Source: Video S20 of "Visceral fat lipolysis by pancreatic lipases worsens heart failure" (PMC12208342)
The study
The authors ask how enzymes from an injured pancreas act on fat cells, and whether this matters in heart failure. They use mice, human tissue and cultured cells, including live imaging of cells given purified enzymes.

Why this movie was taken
It belongs to the stepwise test of purified enzymes on cultured mouse 3T3-L1 adipocytes. Here the cells are exposed to honeybee venom phospholipase A2 (HbPLA2, which cleaves phospholipids) and "lipase" (recombinant human pancreatic triglyceride lipase fused to mCherry, plus its cofactor colipase). Only one channel is shown: LipidTOX Green (printed as "LipoTOX green"), a neutral lipid stain that marks lipid droplets. The dead-cell dye TO-PRO-3, mCherry and bright-field channels are in separate movies. Single panel, laser scanning confocal, 20x objective, one image every 3 min; the printed clock runs from 00:00 to 06:00 (h:min). No scale bar. When each enzyme was added relative to the clock is not stated.

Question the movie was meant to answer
What happens, if anything, to the adipocytes' lipid droplets over time when both enzymes are present?

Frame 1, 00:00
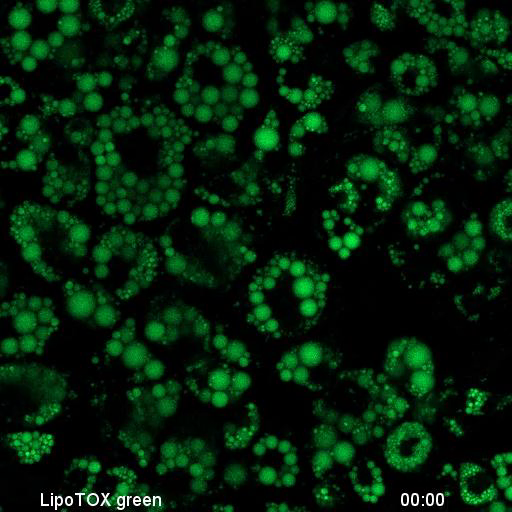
These cultured adipocytes store energy as triglyceride in lipid droplets, each an oil core enclosed by a phospholipid monolayer with coat proteins such as perilipin. Normally the cell's own lipases (ATGL, then HSL and monoglyceride lipase) release fatty acids from this store under hormonal control. Pancreatic lipase works differently: it is a secreted enzyme that digests fat at an oil-water interface, where colipase helps anchor it. From outside an intact adipocyte it should have little access to the droplets, because the plasma membrane and then the droplet monolayer stand in the way. Both barriers are phospholipid, the substrate of HbPLA2, so the experiment asks whether having both enzymes present exposes the stored fat to digestion.

At clock zero the stores look largely intact. LidipTOX-stained fat would leak no shape information about the membrane, but LipidTOX fills round, well-bounded droplets, still grouped cell by cell, and many cells carry them as a ring around an unstained centre, probably nucleus and cytoplasm. Some cells hold a few large droplets and others many tiny ones, the multilocular, uneven maturity typical of 3T3-L1 cultures. Faint haze in some cells is probably out-of-focus lipid. The companion lipase channel of this same field is blank at this time, but HbPLA2 may already be present, so this is a reference point rather than a proven untreated baseline.

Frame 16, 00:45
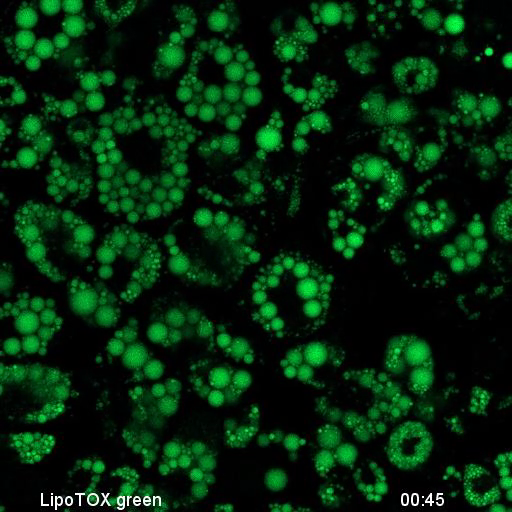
A few adipocytes have abruptly lost control of their fat stores, while most still hold theirs intact. The first losses are small: a body in the upper-right corner and a drop beside a ring-shaped cell near the bottom turn granular and vanish between 00:18 and 00:27. In the same corner, crowded small droplets give way from about 00:33 to loose droplets and a few very bright, smooth spheres. One sphere is already spiky by 00:39 and only a faint remnant by 00:45, so fat can go from pooled and round to misshapen and dim within about 10 minutes. The ring-shaped cell breaks up over the same period, leaving a short row of droplets and one big isolated drop.

This looks like coalescence followed by breakdown of the oil rather than slow shrinkage by the cell's own lipolysis. The companion lipase channel of this field fills these two places from 00:18 to 00:21, while in most other cells lipase stays outside the boundary. Local lipase entry therefore probably drives the breakdown, after HbPLA2 has opened the cell membrane. HbPLA2 may also erode the droplet monolayer; in other cells, phosphatidylcholine shortage promotes droplet coalescence [PMC10866454]. LipidTOX itself cannot show hydrolysis. Elsewhere droplets show no consistent shrinkage, so collapse proceeds cell by cell.

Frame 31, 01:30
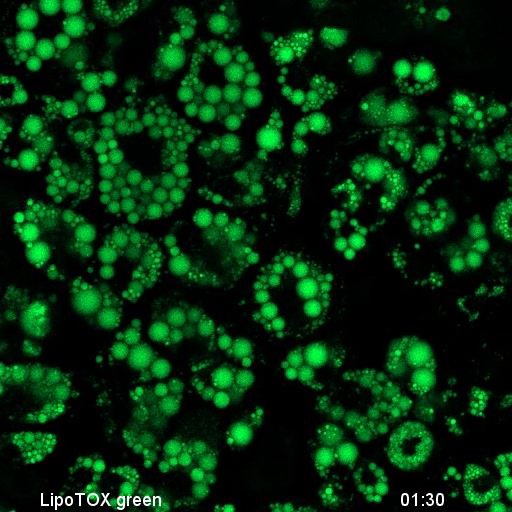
The adipocytes now show a two-step loss of stored fat: droplets first fuse, then the merged oil breaks down. In a grape-like cell near one edge, the central drop grows and brightens as its satellites disappear, dominating the cell by 01:24. By 01:30 it is a ragged, granular mass with faint remnants. In the upper-right corner, a bright sphere left by the first failing cells turns mottled at 01:00, and a drop near the top margin swells, then loses its roundness by about 01:21. The isolated drop near the bottom becomes irregular by 00:51 and is nearly gone by 01:03.

Fusion may reflect HbPLA2 stripping the phospholipid monolayer. The roughening is probably lipase at the bared oil surface, where fatty acids and monoglycerides accumulate and disrupt the smooth interface. The companion lipase channel supports this order: lipase signal surrounds the bottom drop at 00:48 and the grape cell's drop by 01:27, one frame before each is clearly deformed. Floating out of focus could explain a disappearance, but not this roughening in place.

Other cells are just entering step one: a tight ring of tiny droplets becomes two large drops, and another cell fuses on only one flank, suggesting local attack. Most central cells remain intact.

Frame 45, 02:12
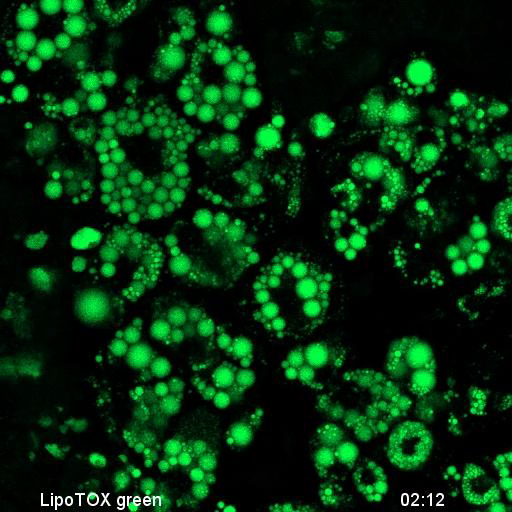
More adipocytes are losing their fat stores, and fusion commonly comes before breakdown, but the delay between the two varies from cell to cell. Near the left margin, a cell's droplets merged into one bright sphere by 01:45. It stayed smooth until 01:57, then became a dim, granular mass by 02:06. Droplets beside it turned into very bright, angular bodies by 02:06 and were ragged by 02:12. Oil relaxes into spheres under interfacial tension, so these shapes suggest a changed surface or interior, probably fatty acids, monoglycerides or their soaps produced by lipase. At the upper right, two drops fused by 01:45 yet remain a smooth sphere, so fusion alone does not destroy the store. Near the top, a chain of small droplets instead deforms and fades between 01:45 and 02:03 without first pooling into a large drop.

In the lower left, one cluster fused and then fragmented. Its large, hazy neighbour lies partly out of focus; it became a ragged mass at about 02:03 and faded. The companion lipase channel fills that cell over the same minutes, so breakdown explains this loss better than detachment. Many central cells, including the largest ring, barely changed and still exclude the strong lipase signal, so the patchy damage follows where lipase has entered.

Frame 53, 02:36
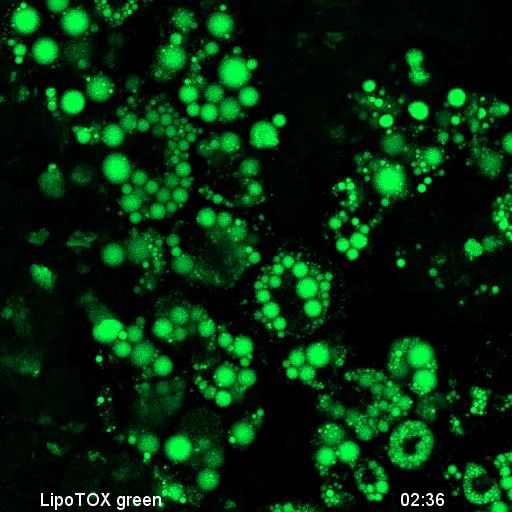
The adipocytes' stores are now failing faster, and the largest ring, intact until about 02:27, has begun to go. By 02:33 one flank had swapped its small droplets for a single big drop while the rest held. In the companion lipase channel this flank faces an area already filled with lipase, but the cell still excludes it. Fusion can therefore precede bulk lipase entry. HbPLA2 may be stripping the monolayer, perhaps helped by fatty acids from the failing neighbours.

One cell near the right margin runs the whole sequence within 24 minutes: its six droplets merge into two very bright bodies by 02:24, one with a pointed edge, and both are dimmer, one ragged, by 02:36. The smooth upper-right sphere, fused since about 01:39, held until 02:27, then became lobed and is now pinched in two. Its long lag matches lipase exclusion: strong lipase signal was absent around it until about 02:15, covered about half its rim at 02:21 and surrounded it by 02:27, only minutes before it lost its shape. The angular bodies on the left have faded to dim flakes, consistent with digestion, though LipidTOX cannot exclude drift.

The central ring and the small ring at lower right remain little changed.

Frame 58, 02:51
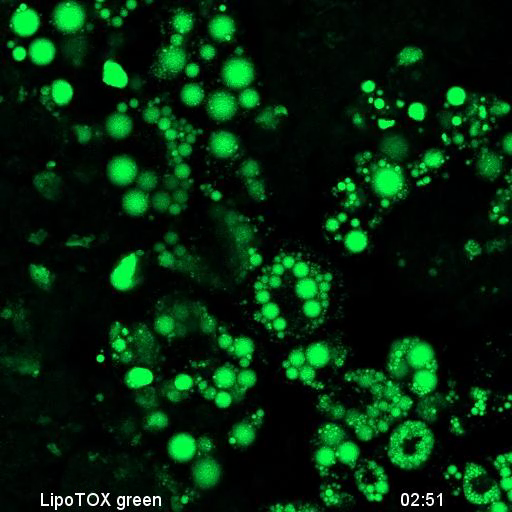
The adipocytes' fat stores are now failing by a repeatable sequence: droplets fuse, the merged oil brightens, it stops being round, then it dims and roughens. The left-hand cell beside the hazy ring shows most of this: by 02:39 its droplets have pooled into one broad drop, which brightens by 02:45 and is a pointed teardrop by 02:51. A drop above the largest ring likewise brightens and turns angular. LipidTOX brightening probably reflects altered oil composition or dye uptake rather than new fat, although a shift into focus could contribute.

Of the two lobes of the pinched upper-right body, one faded while the other became a very bright, angular mass by 02:39 and then a dim remnant. In the companion TO-PRO-3 channel this oil, unstained while round, takes up the dye from about 02:30. Fusion alone did not cause that, so the oil has changed chemically or at its surface, as lipase products would predict.

The largest ring keeps coarsening, and a four-droplet cluster near the upper right is now a single smooth sphere. The hazy ring lost its upper droplets without visible fusion, so drift remains possible there. The central ring and most lower-right cells still hold; they lie ahead of the spreading lipase signal, so survival so far reflects position as well as the cell itself.

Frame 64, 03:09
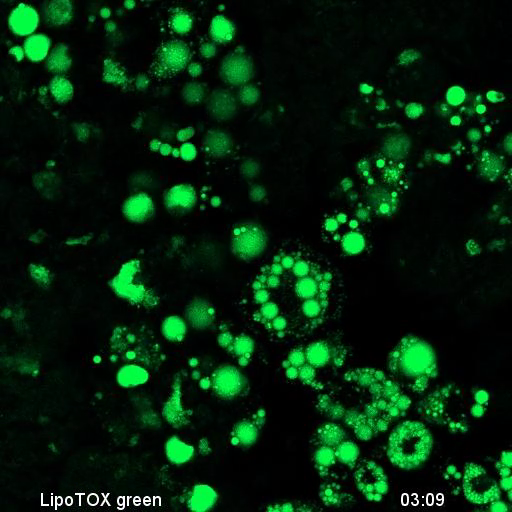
The adipocytes are now passing quickly from fusion to breakdown. The largest ring, coarsening since about 02:33, has pooled into a few drops; one big sphere became mottled at 03:00 and is nearly gone by 03:09, while two others are losing their roundness. The companion lipase channel reaches the middle of this cell at about the same time, so lipase probably acts soon after it gains the pooled oil. The mottling makes simple loss of focus a weaker explanation.

The left-hand teardrop bent by 03:00 and is now ragged and granular, and the angular drop above the largest ring became granular within about 6 minutes, supporting the sequence. At lower left, several drops turn bright and misshapen from 02:54. An upper-right sphere, bright at 03:06, seems to vanish by 03:09, but the companion merged view shows it pushed aside and out of focus, still a large drop. Small droplets now occupy its old place, so this is movement, probably as its cell ruptures, and not sudden digestion.

The hazy ring also condensed into large smooth spheres, so fusion, which I had not seen there, now explains its losses better than drift alone. At lower right, two drops fused, but the central ring and small ring still hold.

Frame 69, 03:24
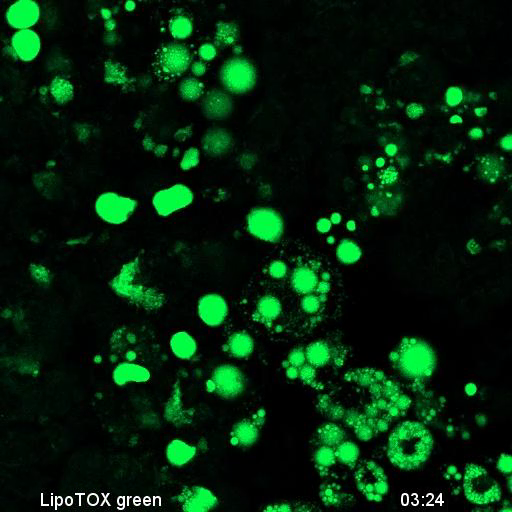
The central ring, one of the longest-resisting adipocytes, has now entered the fusion step. Its droplets kept their arrangement until about 03:15, then neighbours merged, leaving four or five larger drops by 03:24. These are still round and smooth, so this probably reflects HbPLA2 weakening the phospholipid monolayer, with little visible sign yet of lipase action. A halo of tiny droplets persists around them, so not all of the cell's lipid has joined the fusion.

Other stores are further along. The two non-round drops from the largest ring became intensely bright, angular bodies by 03:18, and a bright drop near the top turned granular by 03:21, both fitting lipase products changing the oil. Two dim spheres flanking the central ring brightened while moving, so a focus shift could contribute there.

At lower right, a cell of small droplets lost most of them between 03:15 and 03:24 without an obvious large fusion product, whereas the small ring beside it barely changed.

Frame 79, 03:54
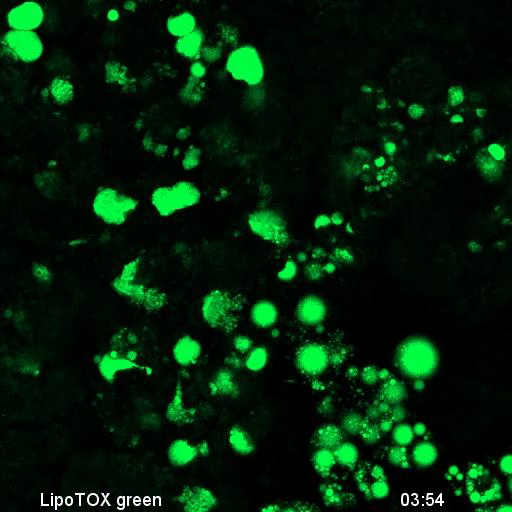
The last well-organised adipocytes are now losing their stores, and the small lower-right ring, the most resistant so far, gives way within about 20 minutes. It held until about 03:27, was lumpy at 03:30 to 03:33, had larger drops by 03:39, and was a few separate smooth drops by 03:45. In the companion lipase channel the neighbouring cell filled with lipase at about 03:27, while this ring still excluded it. Collapse after hours of stability may mean that HbPLA2 damage reaches a threshold, but its timing also suggests that products or injury from the failing neighbour help trigger fusion.

The central ring has pooled further into two large round drops, while a third drop turned kidney-shaped by 03:54 and the halo of tiny droplets largely vanished. Strong lipase signal began entering this cell at about 03:48 but has not yet surrounded the two round drops. Drops within one cell therefore enter breakdown separately, probably as lipase reaches each oil surface.

Beside it, a smooth drop became granular along one side by 03:39 and then frayed outward from there, supporting local surface attack over simple focus loss. At lower left, a bean-shaped body drew out a thin tail, which fluid oil would normally retract, so its surface is probably stiffened or its tension lowered by fatty acids or soaps. The two bright bodies from the largest ring roughened more slowly.

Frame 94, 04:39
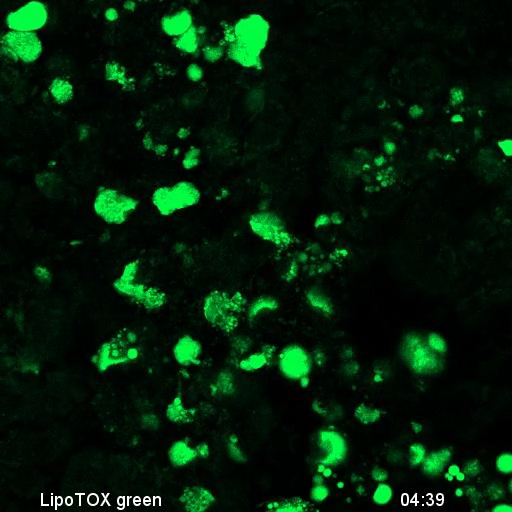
The most resistant adipocytes have now largely lost their separate small droplets, and their pooled oil is breaking down from one side. In the crowded lower-right cells, droplets merged or vanished from about 04:09, and by 04:18 one group had a large sphere speckled with tiny droplets. It became a crescent between 04:30 and 04:39. Two round drops above had become a crescent and a wedge by 04:09, then thinned and dimmed. The missing side is probably digested or lost oil, or a product-rich phase that excludes LidipTOX, fitting lipase attack starting at one patch of surface.

The biggest sphere stayed round until 04:18, was misshapen by 04:24, notched by 04:30 and dim and lobed by 04:39, while a neighbouring drop remained round. Breakdown is therefore fast once started, but its lag differs between drops.

Older angular bodies on the left barely changed, so digestion may stall as products accumulate. The thin tail noted earlier has gone, weakening my argument for a stiffened surface there.

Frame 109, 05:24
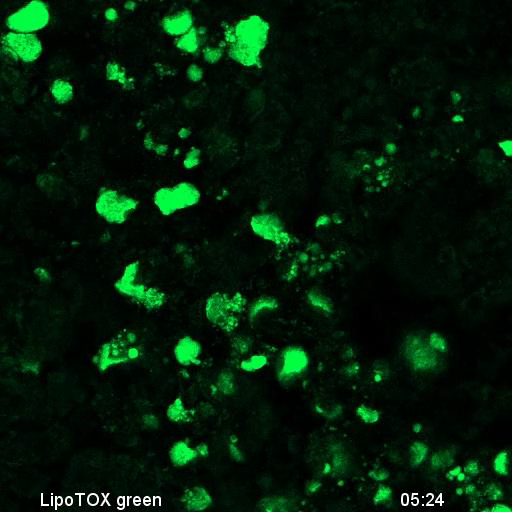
The adipocytes' remaining pooled drops are passing through breakdown, while lipid that has already changed shape mostly stays put. The central drop that was still nearly round at 04:39 stays bright, loses its roundness by about 04:48 and is notched on one side by 05:09. By 05:24 its bright lipid has drawn into part of its former outline, leaving a dimmer fringe. The companion lipase channel borders about half of its rim from about 04:48, and TO-PRO-3 enters the oil soon after. This fits lipase attack starting at one surface patch, with products building up there. A round drop at the right margin also becomes one-sided, flattening from 04:57 and forming a crescent by about 05:06.

The lower-right crescent collapses into diffuse haze by 04:48, then spreads and fades, so its lipid probably dispersed into fine particles, although focus loss could add to this. The two crescents near the centre persist, so a crescent is not always brief. Most older bodies on the left also hold, strengthening the idea of a stall. Lipase signal remains strong around them, so the enzyme has not simply washed away, though it may be inactive. Product build-up without an acceptor such as albumin could inhibit it, or the residue may be indigestible; this movie cannot separate these.

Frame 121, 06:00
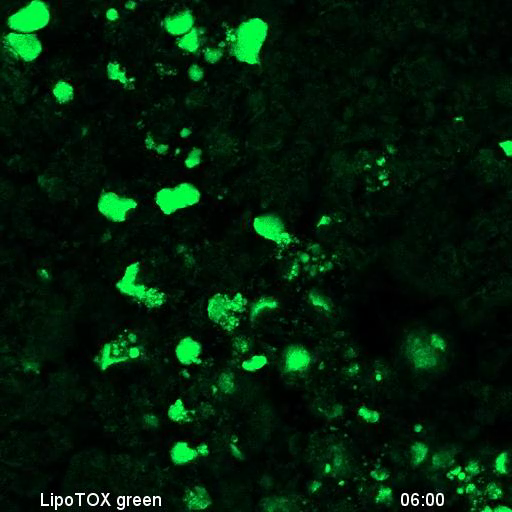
The adipocytes' stores have nearly stopped changing: most angular, granular and crescent-shaped bodies keep their form from 05:24 to 06:00. This supports the stall proposed earlier, whether from product inhibition, inactivated enzyme or indigestible residue. The companion lipase channel is still strong across the field, so physical loss of lipase is unlikely. Many bodies look brighter and sharper together after about 05:48, which suggests a focus shift rather than renewed fusion.

The central drop is an exception. Its notched bright lipid rounds up by about 05:36, then shrinks slightly to a compact core with a hazy rim and changes little after 05:42. Its one-sided shape was therefore temporary, so loss of roundness is not a reliable sign of a lastingly stiffened surface; some oil probably remained fluid while the edge was digested or dispersed. Small droplets at the upper right also fade or disappear, perhaps because they have less lipid to lose, although drift could remove them too.

Over six hours, intact droplet clusters have given way to isolated residues. LipidTOX shows this collapse, and the timing in the lipase channel ties loss of shape to lipase arrival in several cells. Assigning fusion to HbPLA2 still needs matched single-enzyme controls, and hydrolysis needs a fatty acid measurement.

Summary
Adipocytes keep triglyceride in droplets coated by a phospholipid monolayer, inside a phospholipid plasma membrane. Pancreatic lipase needs an exposed oil surface, so HbPLA2 could give it access by attacking both barriers. At 00:00 most cells hold clustered, round droplets. From about 00:18, first single bodies and then whole cells lose this order: small droplets merge into larger smooth drops, which commonly brighten, lose their roundness, then turn granular or fade. Some droplets break down without visible fusion. By 02:12 the upper right and left margin have lost many stores, while the largest ring still holds. That ring has pooled by 03:09. The central ring fuses from about 03:15 and the small lower-right ring from about 03:30. By 06:00 only scattered angular, granular or crescent-shaped residues remain, and those on the left change little after 04:39. The companion lipase channel of the same field spreads through the cells in the same order. Fusion can occur while a cell still excludes strong lipase signal; loss of shape follows within minutes of lipase surrounding a drop in the clearest cases. Shape change therefore probably reflects hydrolysis, but LipidTOX identifies no reaction. Intact cells also brighten between 00:00 and 02:12, so brightness does not measure fat content.

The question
With both enzymes present, the adipocytes lose nearly all their organised droplets within six hours. Droplets coalesce, then many of the pooled drops deform, fragment or disappear. The movie answers this descriptive question clearly: compare intact clusters at 00:00, mixed intact and collapsed cells at 02:12 and 03:09, pooled and misshapen lipid at 03:54, and residues at 06:00. It answers the mechanism only partly. A separate movie from the same series, probably of HbPLA2 before much lipase is present though its labels do not say so, shows cells losing their membrane outline after about five hours while most droplets stay separate and round for over eight. This weakens the idea that HbPLA2 alone causes widespread fusion. Neither movie shows fatty acid release. Some apparent losses are movement out of focus, as for the upper-right sphere at 03:09. In the lipase channel, signal first appears at 00:12, but the time of HbPLA2 addition is unknown, so a true lag cannot be measured.

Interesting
1. Collapse spreads across the culture, with the upper right and left margin early and the lower right late. The labelled lipase shows why breakdown is patchy: it fills cells one by one behind an advancing edge. The largest, central and small lower-right rings all fuse when this edge is at or near their border, before the bulk of lipase enters. Products from failing cells may injure neighbours. The order is clear, its cause uncertain. Test by adding albumin to bind fatty acids, and by comparing active with catalytically dead lipase.

2. Residues on the left lose only about a sixth of their stained area from 03:54 to 06:00, while lower-right cells lose more than half. Lipase signal stays strong, so local product build-up, inactive enzyme or an indigestible residue fits better than loss of enzyme. The residues also take up TO-PRO-3, which tracked round drops lacked before lipase reached them; negatively charged fatty acids binding this positively charged dye is one possible reading. It also means that TO-PRO-3 here does not mark only dead nuclei. I am moderately confident of the stall, less of its cause. Test by adding albumin, calcium or fresh lipase late, and by analysing the residue's lipids.

3. Pooled drops in one cell break down separately, often from one side. In the central ring, lipase covers half the rim of one drop at about 04:00 and of the other at about 04:06, and each loses its round shape within about 6 minutes. Lipase may therefore start at the surface patch it reaches first. Confidence is moderate, because focus changes can mimic asymmetry. Test with faster z-stacks of mCherry-lipase and LipidTOX.

